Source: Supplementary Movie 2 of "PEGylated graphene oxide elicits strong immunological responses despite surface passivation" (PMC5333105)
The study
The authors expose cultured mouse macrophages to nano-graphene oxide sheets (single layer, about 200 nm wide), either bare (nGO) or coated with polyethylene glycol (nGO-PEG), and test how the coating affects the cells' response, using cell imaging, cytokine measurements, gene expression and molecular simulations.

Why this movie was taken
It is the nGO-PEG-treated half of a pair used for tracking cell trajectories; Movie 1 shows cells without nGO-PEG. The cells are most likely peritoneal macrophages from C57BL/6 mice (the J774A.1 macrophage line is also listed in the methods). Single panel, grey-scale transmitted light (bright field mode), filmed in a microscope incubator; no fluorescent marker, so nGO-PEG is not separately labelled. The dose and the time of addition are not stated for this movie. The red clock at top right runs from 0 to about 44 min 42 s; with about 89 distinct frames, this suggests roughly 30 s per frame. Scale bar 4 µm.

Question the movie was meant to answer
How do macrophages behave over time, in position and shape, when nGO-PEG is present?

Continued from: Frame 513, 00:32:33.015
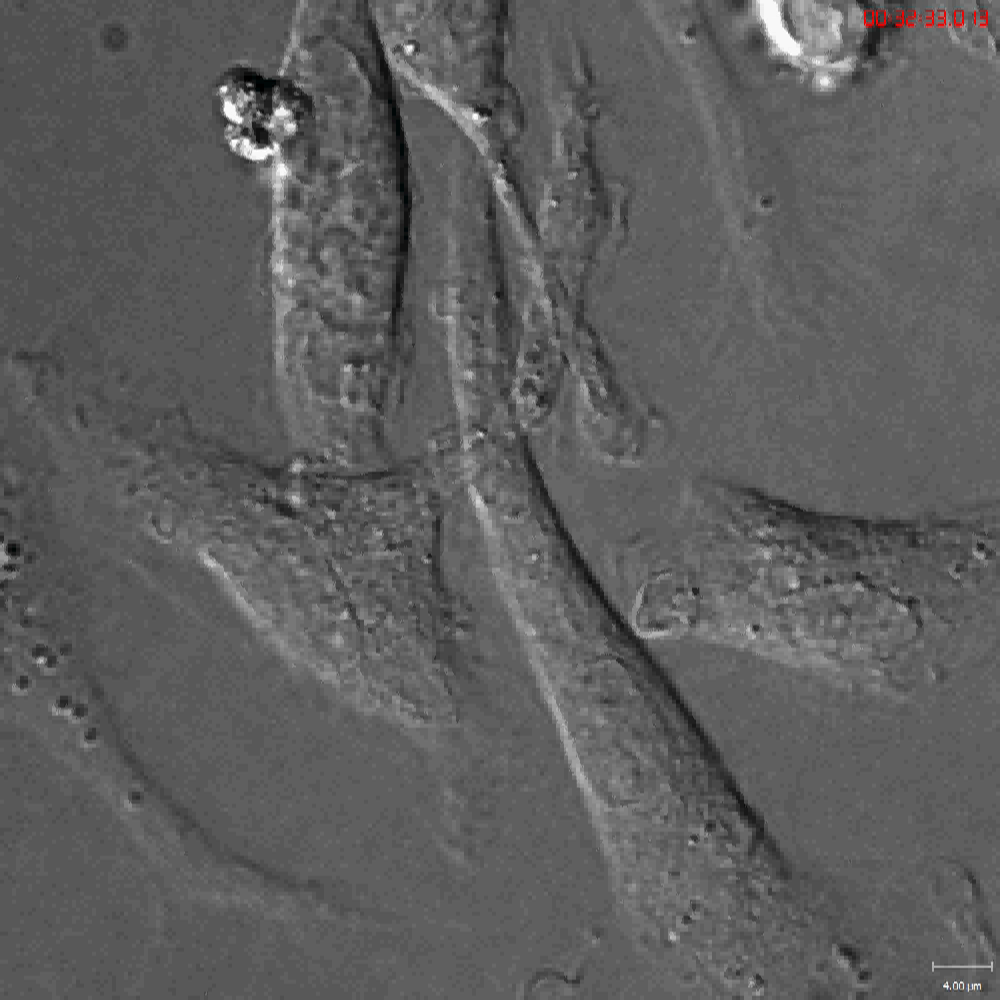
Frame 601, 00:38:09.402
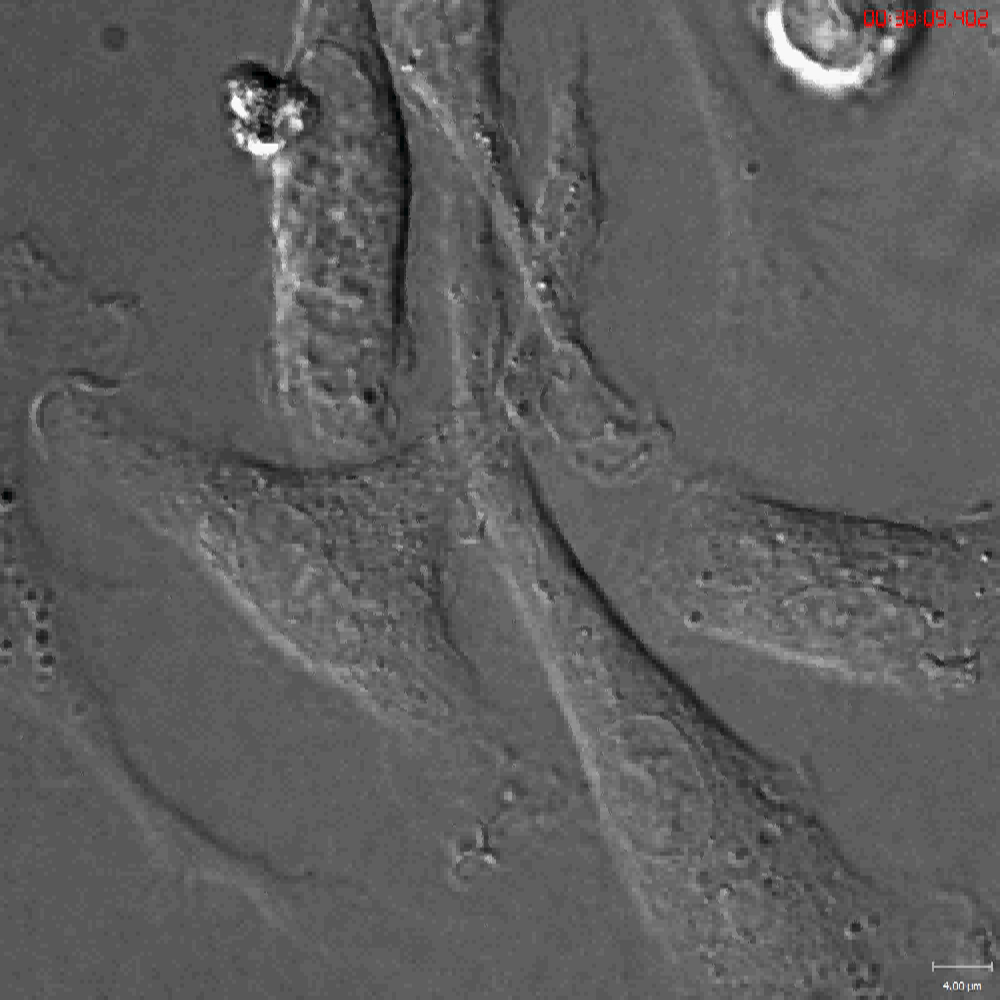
The lobed macrophage reactivates the process I had called a probable retraction fibre. Its faint thread thickens into a tapered tip about midway, opens into a ruffled fan, curls into loops and then condenses into a small knot of folds, all within roughly three minutes. The cell regains little more than the thread's old reach, probably because Rac-driven actin assembly restarted along a track that was still anchored. Its polarity was therefore reversible. The opposite front ends in a curled edge, and a ruffled sheet appears beyond it, possibly from a neighbour outside the field.

At the junction, the lobed cell's arched margin stays connected to the spindle tips and looks broader, suggesting a sustained contact. The slender crossing process widens within about a minute from a narrow tip into a folded fan about 6 µm across.

The lower spindle-shaped cell carries its nucleus another 4 µm toward its far end, leaving a drawn-out tail still attached at the junction. The tapered cell pulls most of its remaining body toward the field margin, its granules moving back with it, and leaves a thin curved process behind. Curls on the lower spindle-shaped and oval cells subside within a minute or so. Macropinocytosis remains possible, but neither sealing nor nGO-PEG uptake is resolved.

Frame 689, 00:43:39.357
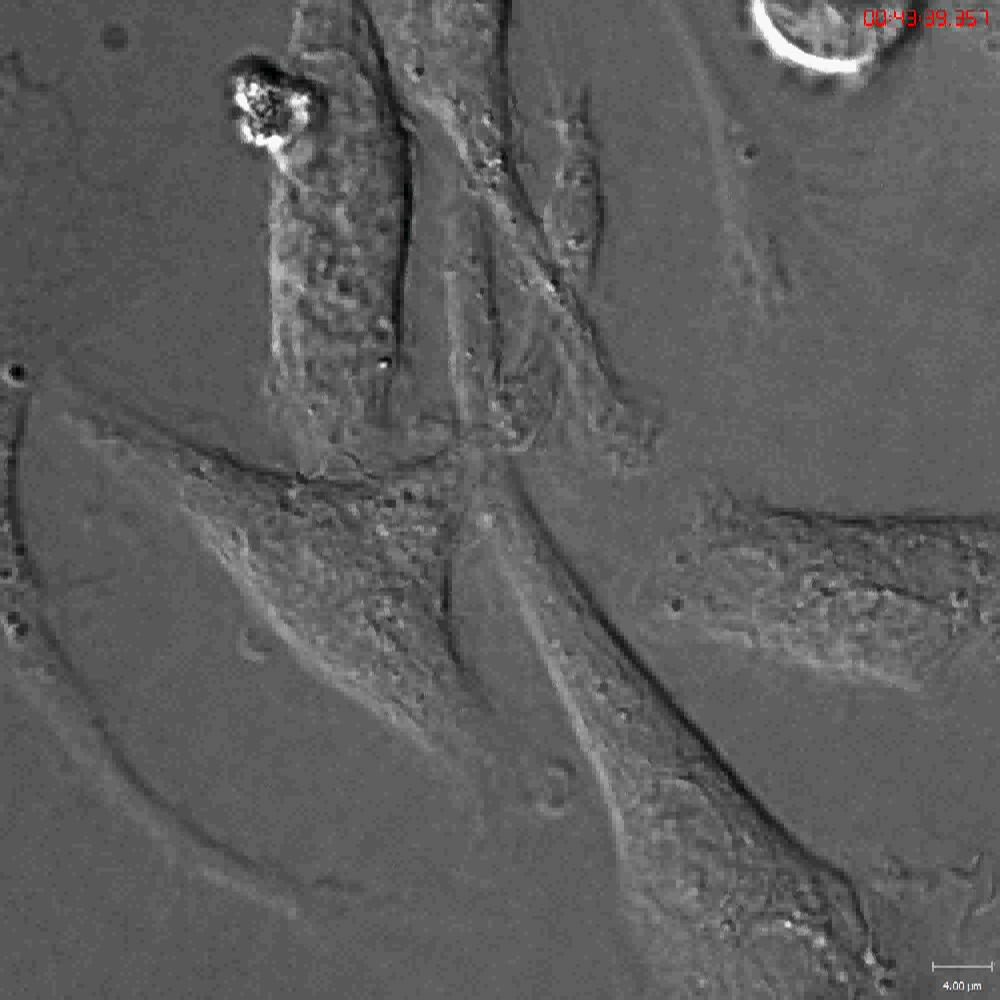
The lobed macrophage now runs both of its fronts down. The reactivated process reopens its knot into a ruffled fan, closes that into a loop enclosing granules, and flattens into a broad sheet within about three minutes. It then withdraws to a tip roughly 3 µm short of the old knot, leaving a small ring beside it. The opposite front bunches its curled edge into folds and ends as a plain taper. Actin assembly restarts readily at both ends, but adhesions probably fail to hold the gain, so contraction wins and the side margins pull into smooth arcs.

At the junction, folds twice rise along its arched margin, and a thin sheet, probably from the tip of the spindle with the knobbly body, finally reaches it, so the contact persists.

The lower spindle-shaped cell moves its nucleus another 4-5 µm, keeping a pace near 0.8 µm/min, so its body now lies far from the junction on a long tapering tail. It also raises a ring about 5 µm across on its flank that vanishes within about a minute; neither closure nor nGO-PEG cargo is resolved. The crossing process's fan narrows, and the oval cell's ruffles subside. Ruffling and travel are therefore separable: the lobed cell ruffles hard for little gain, while this cell advances steadily. Only the untreated pair can show whether nGO-PEG matters.

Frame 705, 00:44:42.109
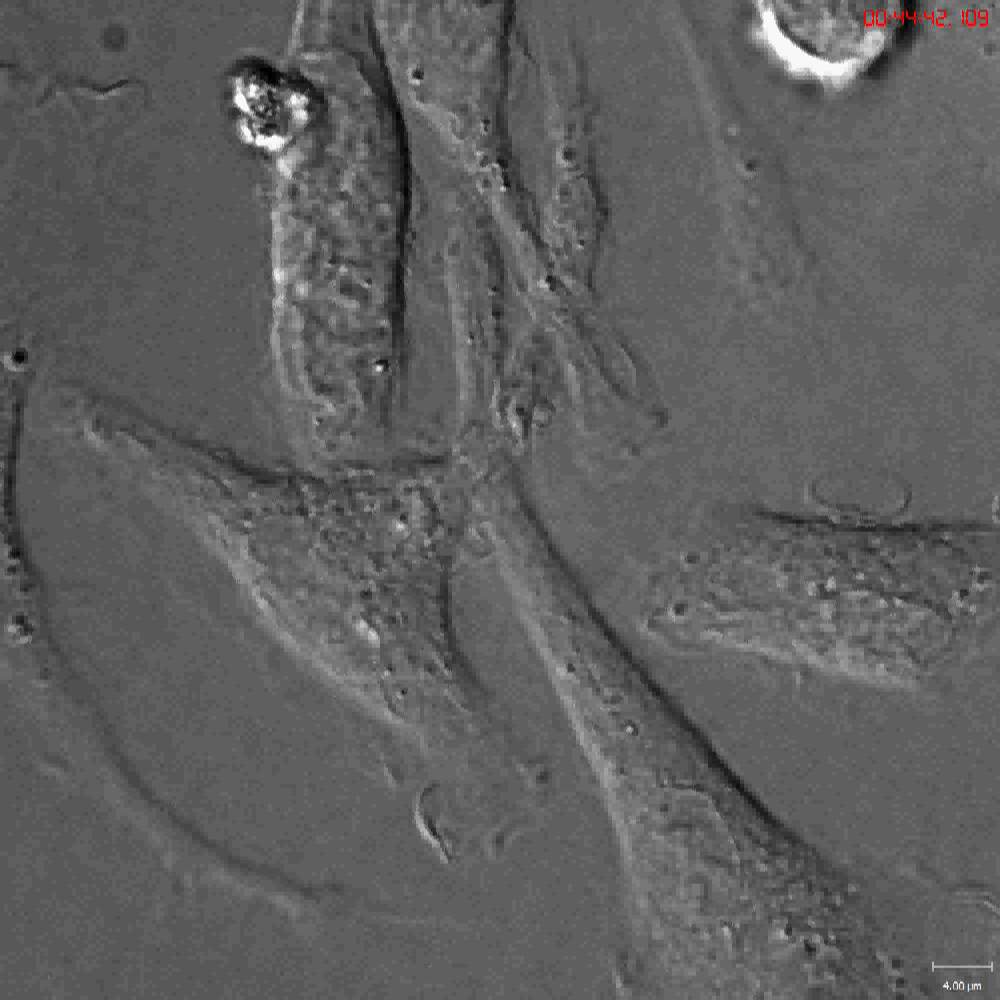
The lobed macrophage restarts the front beside the lower spindle-shaped cell almost as soon as it had withdrawn, so what I called a front running down was only a pause. Faint loops rise beyond the tip within about half a minute. By the last frame, a thin sheet fills that ground, roughly 4 µm farther out, with a curled fold along its margin. Actin probably re-extends over ground it had recently vacated, while the opposite front stays a plain taper.

The oval cell shifts its ruffling from a fold just off its tip to a loop about 6 µm wide on its flank, and its ragged tip sharpens. The crossing process flattens into a thin sheet with an elongated loop, and refractile granules cluster beside the middle spindle's tip. Macropinocytosis remains plausible, but no sealing is resolved.

The movie ends with macrophages that all ruffle repeatedly but differ in travel. The spindle with the knobbly body and the oval cell are nearly where they began, the lower spindle-shaped cell has carried its nucleus far from the junction, and the tapered and flat granular cells have drawn most of their bodies out of view. Whether nGO-PEG alters this requires Movie 1.

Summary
These macrophages couple actin-driven protrusion to adhesion and contraction, and they fall into two behaviours. The lobed cell ruffles and reshapes: between 5 and 27 min it pushes one process about 13 µm beyond its starting tip, to the field margin, at up to 1 µm/min in bursts, then gives some back. Its opposite process shrinks to a thread by 32:33, re-ruffles by 38:09 and re-extends by 44:42. Adhesion probably decides whether a ruffle becomes lasting ground.

Other cells travel. From about 16 min a nucleus-like body leaves the junction and moves some 25 µm along the lower spindle-shaped cell in 28 min (0.9 µm/min), while a tail stays attached behind. The middle spindle thins meanwhile from about 8-9 to 3 µm, so the two are probably one long cell. The flat granular cell's nucleus slides out of the field by about 28 min, and the tapered cell withdraws its thick body to the margin, leaving a thin arc. The spindle bearing the knobbly body barely moves. Folds and loops lasting about a minute rise throughout; some may be macropinocytic, though none visibly seals.

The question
The movie answers it partly. It shows how macrophages behave during stated nGO-PEG treatment: all ruffle continually, some only reshape, and some translocate. Comparing 16:53, 27:05 and 43:39 shows the travelling nucleus; 00:00 with 21:33 shows the lobed cell's extension; 00:00 with 44:42 shows the lost bulk of the tapered and flat cells. Directions differ between cells.

The movie cannot say whether nGO-PEG causes any of this. The sheets are invisible, dose and addition time are unstated, and few cells are in view. In the untreated Movie 1 cells also ruffle. Most bodies there hold their places, with the largest shift roughly 10 µm, but typical displacement of cell texture is similar (about 3 µm in both). One field each cannot separate treatment from cell-to-cell variation.

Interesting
1. The probable nucleus passes the junction and then moves steadily for 28 min. Contraction behind it or traction ahead could drive this, and whether the middle and lower spindles are one cell is likely but unproven. A nuclear dye with a membrane marker would settle identity; local myosin II inhibition at the tail versus the front would separate the forces. Repeating this with and without nGO-PEG in many fields would test the effect on migration.

2. Ring-like ruffles, 4-6 µm across, collapse on the lower spindle-shaped cell, and between 21:33 and 27:05 vesicles appear where one stood. This could be macropinocytosis, which macrophages perform constitutively (PMC4823870); confidence is moderate, because closure is unresolved. Fluorescent dextran with a membrane marker, with and without EIPA, would test it; Raman imaging could seek nGO-PEG inside the vesicles.

3. The lobed cell alternates growth between two fronts (21:33-44:42). Competition for actin, membrane or Rac could explain this; so could local adhesion failure. The alternation is clear, its cause uncertain. A Rac biosensor with labelled paxillin, plus local photoactivation of Rac, would separate these.

